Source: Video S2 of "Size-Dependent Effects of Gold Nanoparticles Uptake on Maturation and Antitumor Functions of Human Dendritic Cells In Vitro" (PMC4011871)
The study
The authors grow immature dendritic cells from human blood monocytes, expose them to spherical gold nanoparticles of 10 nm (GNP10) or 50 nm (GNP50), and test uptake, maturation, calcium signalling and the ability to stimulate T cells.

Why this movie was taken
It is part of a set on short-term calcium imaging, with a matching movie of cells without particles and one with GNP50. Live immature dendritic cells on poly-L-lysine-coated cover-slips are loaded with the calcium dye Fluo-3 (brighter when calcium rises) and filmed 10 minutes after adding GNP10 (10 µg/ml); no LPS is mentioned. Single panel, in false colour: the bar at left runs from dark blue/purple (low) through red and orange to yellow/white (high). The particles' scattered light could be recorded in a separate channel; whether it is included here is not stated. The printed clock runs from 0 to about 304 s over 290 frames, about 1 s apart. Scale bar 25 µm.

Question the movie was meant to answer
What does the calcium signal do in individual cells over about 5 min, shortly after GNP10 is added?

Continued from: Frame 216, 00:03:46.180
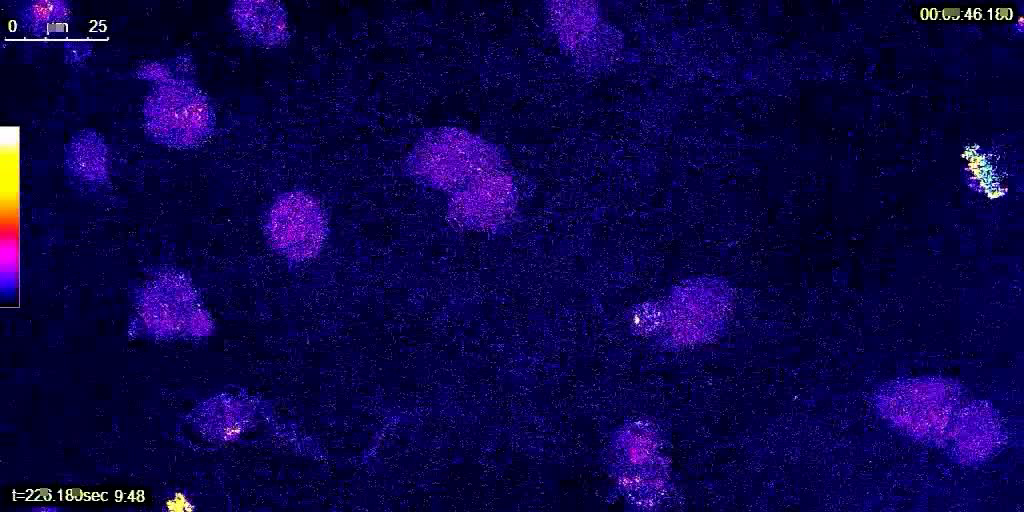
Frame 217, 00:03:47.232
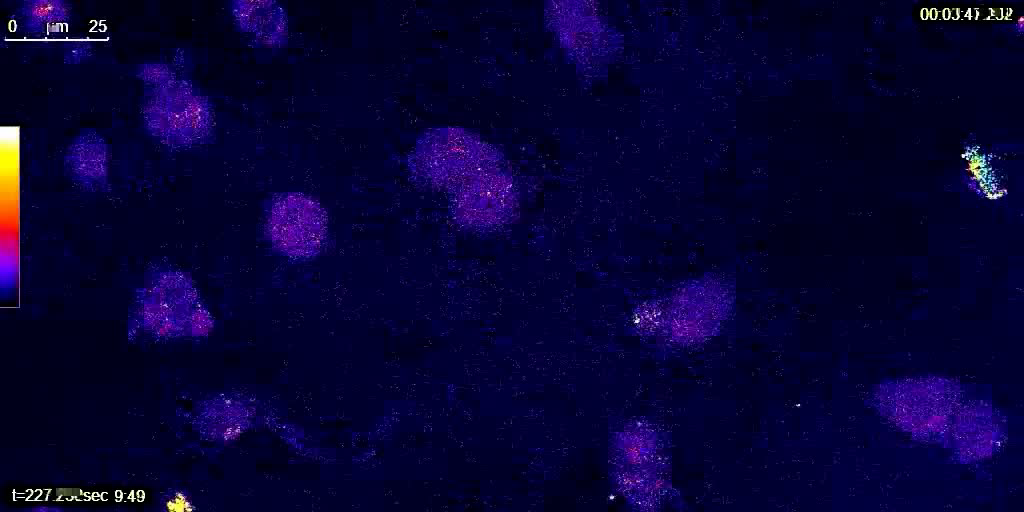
No dendritic cell starts a calcium transient over this second. The lift in the last frame falls back in cells and empty background together, confirming that it came from the image encoding and not from a shared calcium response.

The isolated round cell keeps its modest elevation about 14 s after its Fluo-3 signal began to lift. The tailed cell's two events were at or near their peaks within that time, so a full regenerative release here looks less likely. Probably only a few IP3 receptors opened and pumps are containing the calcium, though a slow climb like the larger right-hand cell's remains possible.

The lobed cell is nearly back at rest apart from a small, slightly brighter patch to one side, present in both frames and before the event. Dye held in an organelle or uneven cell thickness could explain that patch better than residual calcium.

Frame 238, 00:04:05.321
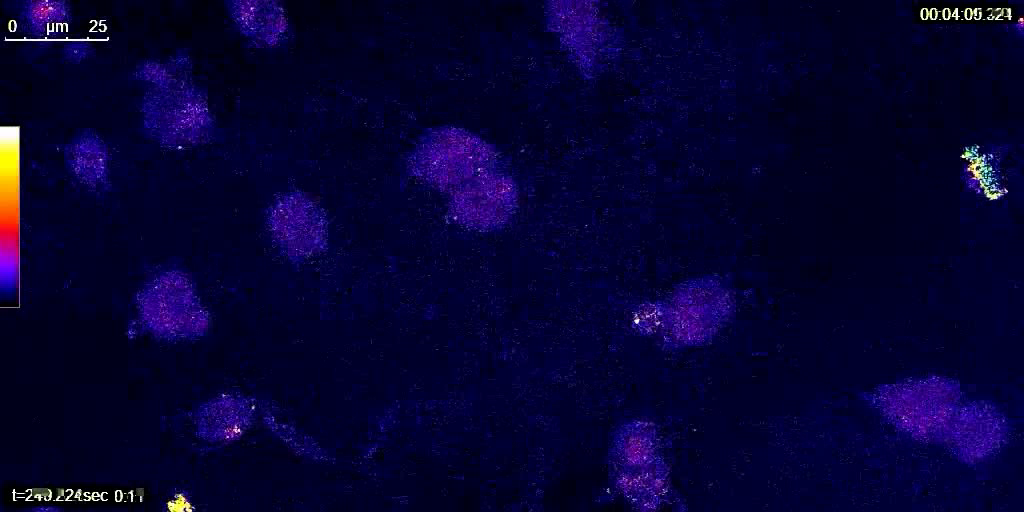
The isolated round dendritic cell completes a weak second calcium elevation, so I would count it as a repeat responder, though not one with a full-sized second transient. Its Fluo-3 signal edges up to a modest peak near 231 s, fades gradually from about 234 s and is close to rest in the current frame (the blurred clock probably reads about 249 s). The event lasts about 30 s from its first lift, about half as strong as the cell's first but longer, which fits limited store release or a small calcium entry nearly balanced by pumps, rather than regenerative release.

The lobed cell reaches rest by about 230 s but keeps its brighter side patch. That favours trapped dye or thicker cytoplasm over residual calcium. The tailed cell and the right-hand pair start no clear transient, and the lower central cell changes only slightly, so the round cell's elevation recruits no visible neighbour.

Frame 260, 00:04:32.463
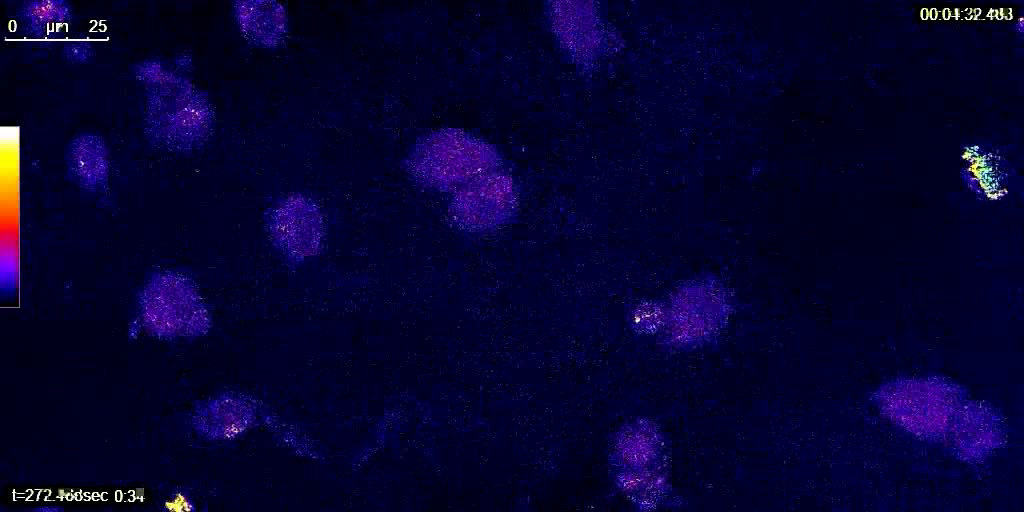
The larger dendritic cell of the right-hand pair is probably starting a third, so far weak, calcium elevation. Its Fluo-3 signal is near rest at about 253-257 s, looks modestly raised across the body by 265 s, and stays so through 268-272 s while its smaller partner remains low. The lift outlasts single-frame flicker but falls well short of the cell's earlier peaks. A limited store release or slight calcium entry, nearly balanced by the pumps, would produce this. It starts roughly 115 s after the second event began, against about 130 s between the first two, which modestly supports a slow recovery step setting the pace.

The tailed, lobed and isolated round cells stay near rest, and the central pair shows no clear event. The grains in the small body abutting the cell left of this pair, like the tailed cell's edge spots, persist without tracking cytosolic calcium, so trapped dye or scattering fits better than calcium release. Activity remains sparse and cell-specific.

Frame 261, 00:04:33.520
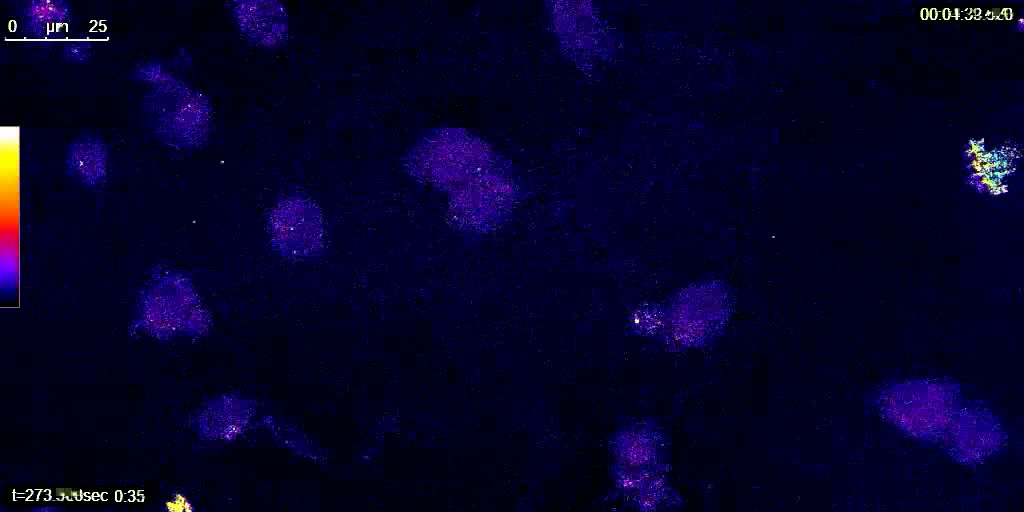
No dendritic cell clearly starts or ends a calcium transient over this second. The larger cell of the right-hand pair keeps its modest Fluo-3 elevation above its smaller partner without climbing further. About 8 s after that lift became visible, pumps are probably still balancing a limited release or entry, though its second event also took about 10 s to build, so a fuller rise is not excluded. All cells and much of the background dim together at this moment while the intensity scale bar does not, which points to a focus or illumination disturbance rather than shared calcium clearance.

The intense clump near the right edge briefly broadens from about 7 to 11 µm within this second, while no cell body is visible around it. Because it changes with the whole field, the same disturbance may have jolted or defocused it. Parts of it show hues absent from the calcium scale, perhaps from the scattered-light channel. This strengthens the earlier view that its signal is not cellular calcium, but does not identify it as GNP10.

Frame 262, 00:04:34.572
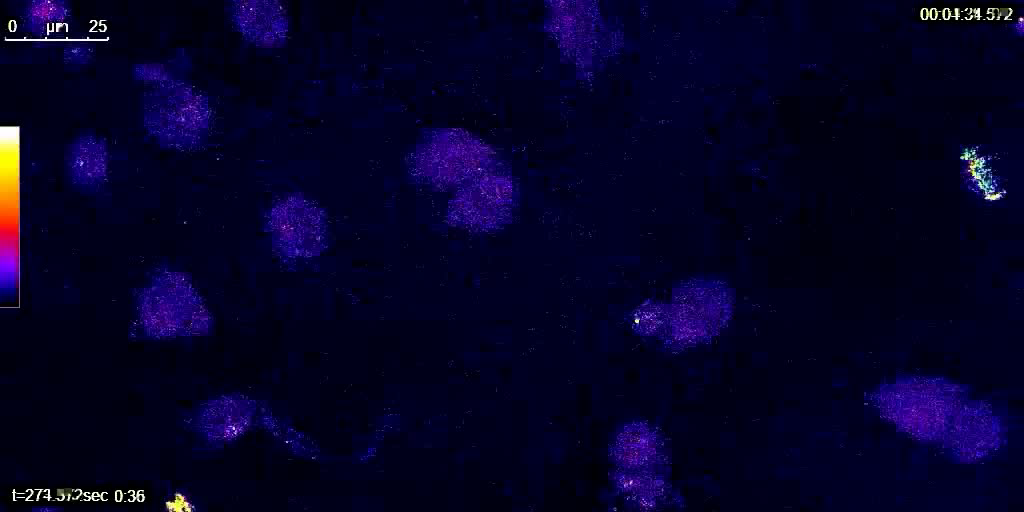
No dendritic cell clearly starts or ends a calcium transient over this second. The larger cell of the right-hand pair holds its modest Fluo-3 elevation, slightly above its smaller partner, about 9 s after the lift became visible. Its second event was already climbing clearly by this stage, so a weak release or entry nearly balanced by pumps now looks more likely than a full third transient, though a later rise is not excluded. All cells stay dimmer than two seconds ago and the background dims further, so the disturbance is not a single-frame flicker, and small falls in any one cell should not be read as calcium clearance.

The intense clump near the right edge returns from its brief broad form to the slanted strip, about 15 µm long, that it has been since the first frame. Its change came with the field-wide dimming, so a jolt or focus shift explains it at least as well as movement of its own. No nearby cell body engulfs or pulls it, so this is not evidence of uptake, and the clump's identity as GNP10 remains unproven.

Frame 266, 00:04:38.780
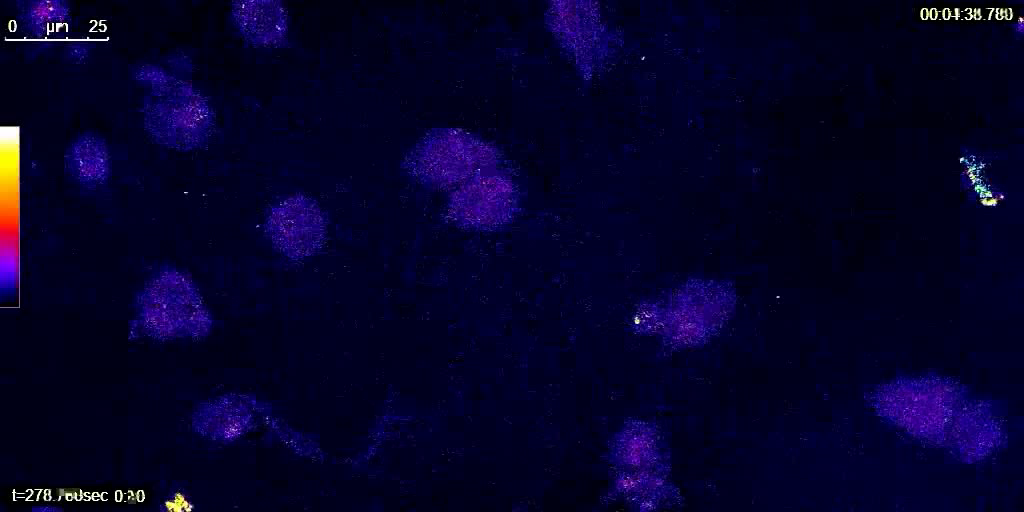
No dendritic cell fires a clear transient over these 4 s. The larger cell of the right-hand pair still holds its modest Fluo-3 elevation above its smaller partner, now about 13 s after the lift became visible. Its second event was clearly climbing by this stage, so this is probably a weak release or entry that the pumps nearly balance, not a delayed full transient. In the central pair, the lower cell may be brightening slightly from about 277 s, but the change is barely above flicker. The tailed, lobed and isolated round cells stay near rest at the dimmer level the whole field has kept since about 273 s.

The clump near the right edge keeps its slanted strip form but thins to about 4 µm wide while its length holds. Together with the lasting dimming, that fits a small change of focus better than tumbling. No cell body is visible around it, so there is still no sign of uptake.

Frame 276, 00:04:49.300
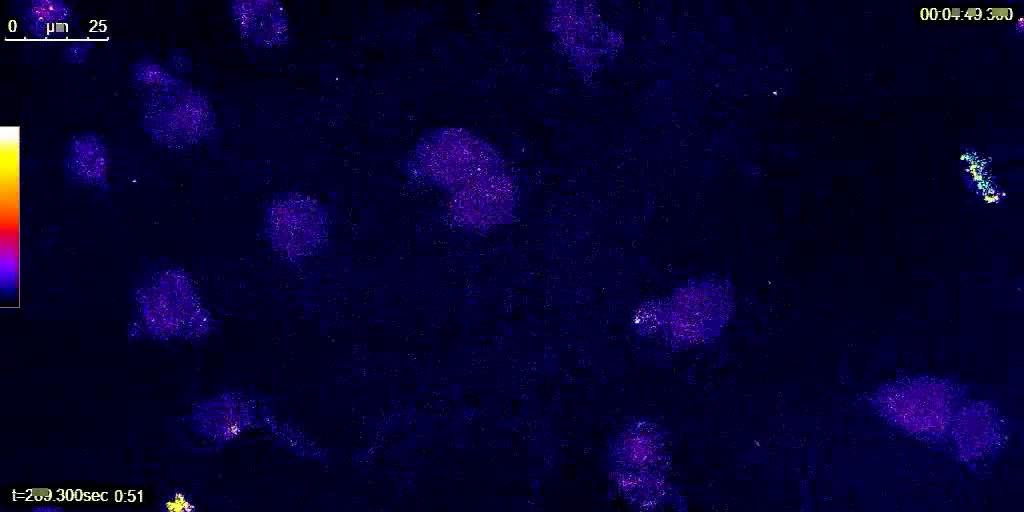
No dendritic cell fires a clear transient over these 10 s. The larger cell of the right-hand pair still sits modestly above its smaller partner on the Fluo-3 signal, about 24 s after its lift became visible, with no further climb and no clear recovery. Its two full events had peaked by this stage, so this is probably a small release or entry that the pumps nearly balance. In the central pair, the lower cell's slight brightening fades toward its partner's level by about 286 s, too small a change to call a transient. A small lobe on the cell at the top edge, near the middle of the field, is just starting to brighten.

The tailed cell stays near rest although about 122 s have passed since its second event began, longer than its first interval of about 110 s. Refilled stores may therefore permit firing without fixing its time, which weakens the idea of a strict recovery clock, though one late interval is slim evidence. Its edge spots, the small body's grains and the clump persist without tracking cytosolic calcium.

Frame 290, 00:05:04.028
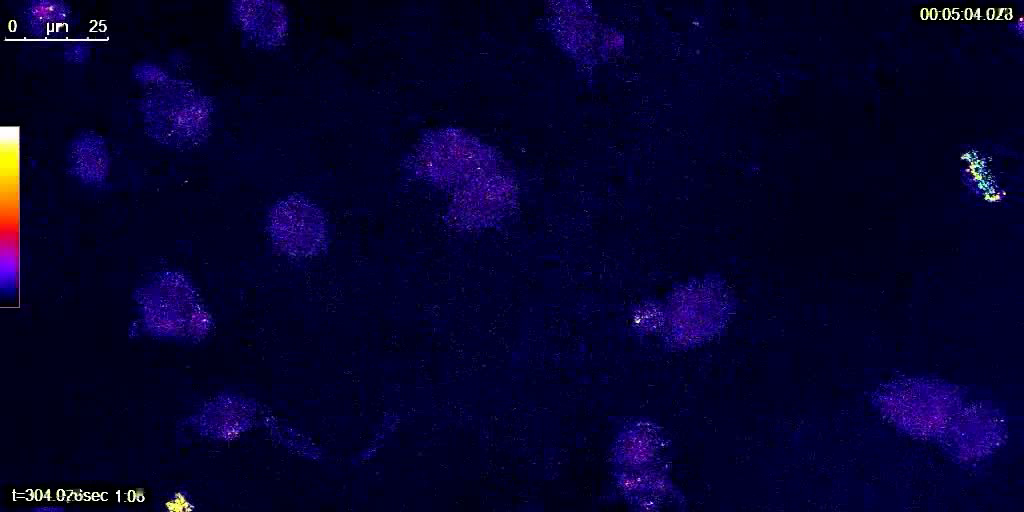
No dendritic cell fires a cell-wide transient in these last 15 s. The larger cell of the right-hand pair holds its modest Fluo-3 elevation until about 297 s, then eases partway toward its partner's level by 304 s while the quiet cells hold steady. This is probably pumps slowly outpacing a small release or entry.

The small lobe on the cell at the top edge, near the middle of the field, stands out from about 291 s and stays bright while its main body remains low, perhaps a local calcium rise in a bleb, though a focus change would look similar. A lobe on a left-hand cell brightens again at the end, too late to follow. The tailed cell remains quiet some 137 s after its second onset, further weakening a strict recovery clock.

Over 5 min, individual cells fired brief, asynchronous, mostly reversible transients, many of them repeatedly, with no sustained overload. Immature cells in the study's particle-free movie also fire such transients, so firing of this kind does not need GNP10.

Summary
Immature dendritic cells keep cytosolic calcium low by pumping it into the endoplasmic reticulum and out of the cell. Store release or entry raises it briefly, and Fluo-3 reports the change; in human dendritic cells, store depletion is known to open store-operated entry (PMC3659124). Here most cells changed their calcium at some point, each on its own schedule. The smaller cell of the right-hand pair began high and recovered over roughly the first 15-30 s. Its larger partner fired from about 17 s, with a shoulder near 49 s, again from 149 s, and weakly from about 260 s. The tailed cell fired from about 55 s and 167 s, the isolated round cell at 87-109 s and weakly at 214-246 s, and the lobed cell at 102-120 s and more weakly at 209-230 s. The cell at the top edge peaked near 122 s and 139 s. The central pair repeated most: the upper cell peaked near 17, 97, 171 and 209 s, the lower near 35, 55 and 75 s with fading strength. Full transients mostly lasted 10-45 s and spread across the body. Store release followed by pump clearance probably explains them, though entry was not separated. Cells kept their dye and returned to near baseline, arguing against membrane rupture. A lasting field-wide dimming from about 273 s is a focus or illumination change, not calcium.

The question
The movie clearly shows what calcium did in individual cells, but only partly answers the larger question behind it. Within about 10-15 min of adding GNP10, about 8 of 13 measurable cells showed a rise of about 30% or more on the display scale, and another was recovering from one. The events were brief, asynchronous and reversible, and many repeated. I saw no shared response or sustained overload. The high cell at 0 s, back to low by 113 s, shows recovery; the lobed cell is raised at 113 s and more weakly at 221 s; no full transient is under way at 304 s. In the study's matching particle-free movie, about 8 of 12 cells also fired such transients, several repeatedly. Firing therefore does not require GNP10, and no obvious gain or loss of activity stands out. One field each, without a pre-exposure period and with different display settings, cannot exclude a change in rate or size. Single-wavelength Fluo-3 gives no absolute calcium values.

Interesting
1. The tailed, lobed, round and larger right-hand cells repeated after roughly 110-135 s, mostly more weakly, but the central cells and the top-edge cell repeated within about 20-80 s. Store or receptor recovery may limit refiring at a pace that differs between cells. Confidence is low: there are few intervals, and the tailed cell stayed quiet 137 s after its second onset. Longer recordings with SERCA block or calcium-free medium would test this.

2. Touching cells fired separately: neither transient in the larger right-hand cell visibly raised its partner, and the central pair mostly peaked out of step. Contact may lack functional gap junctions for calcium or IP3. I am fairly confident of the independence, less so of the cause. Uncaging IP3 in one cell, or dye transfer between partners, would test coupling.

3. The lower central cell fired at about 20 s intervals with falling peaks, while resting cells kept a steady baseline, so bleaching does not explain the fading. Stores that refill only partly, or IP3 receptors that desensitise, could. Confidence is moderate for the pattern and low for the cause. Measuring store calcium directly, with entry blocked or enhanced, would separate these.

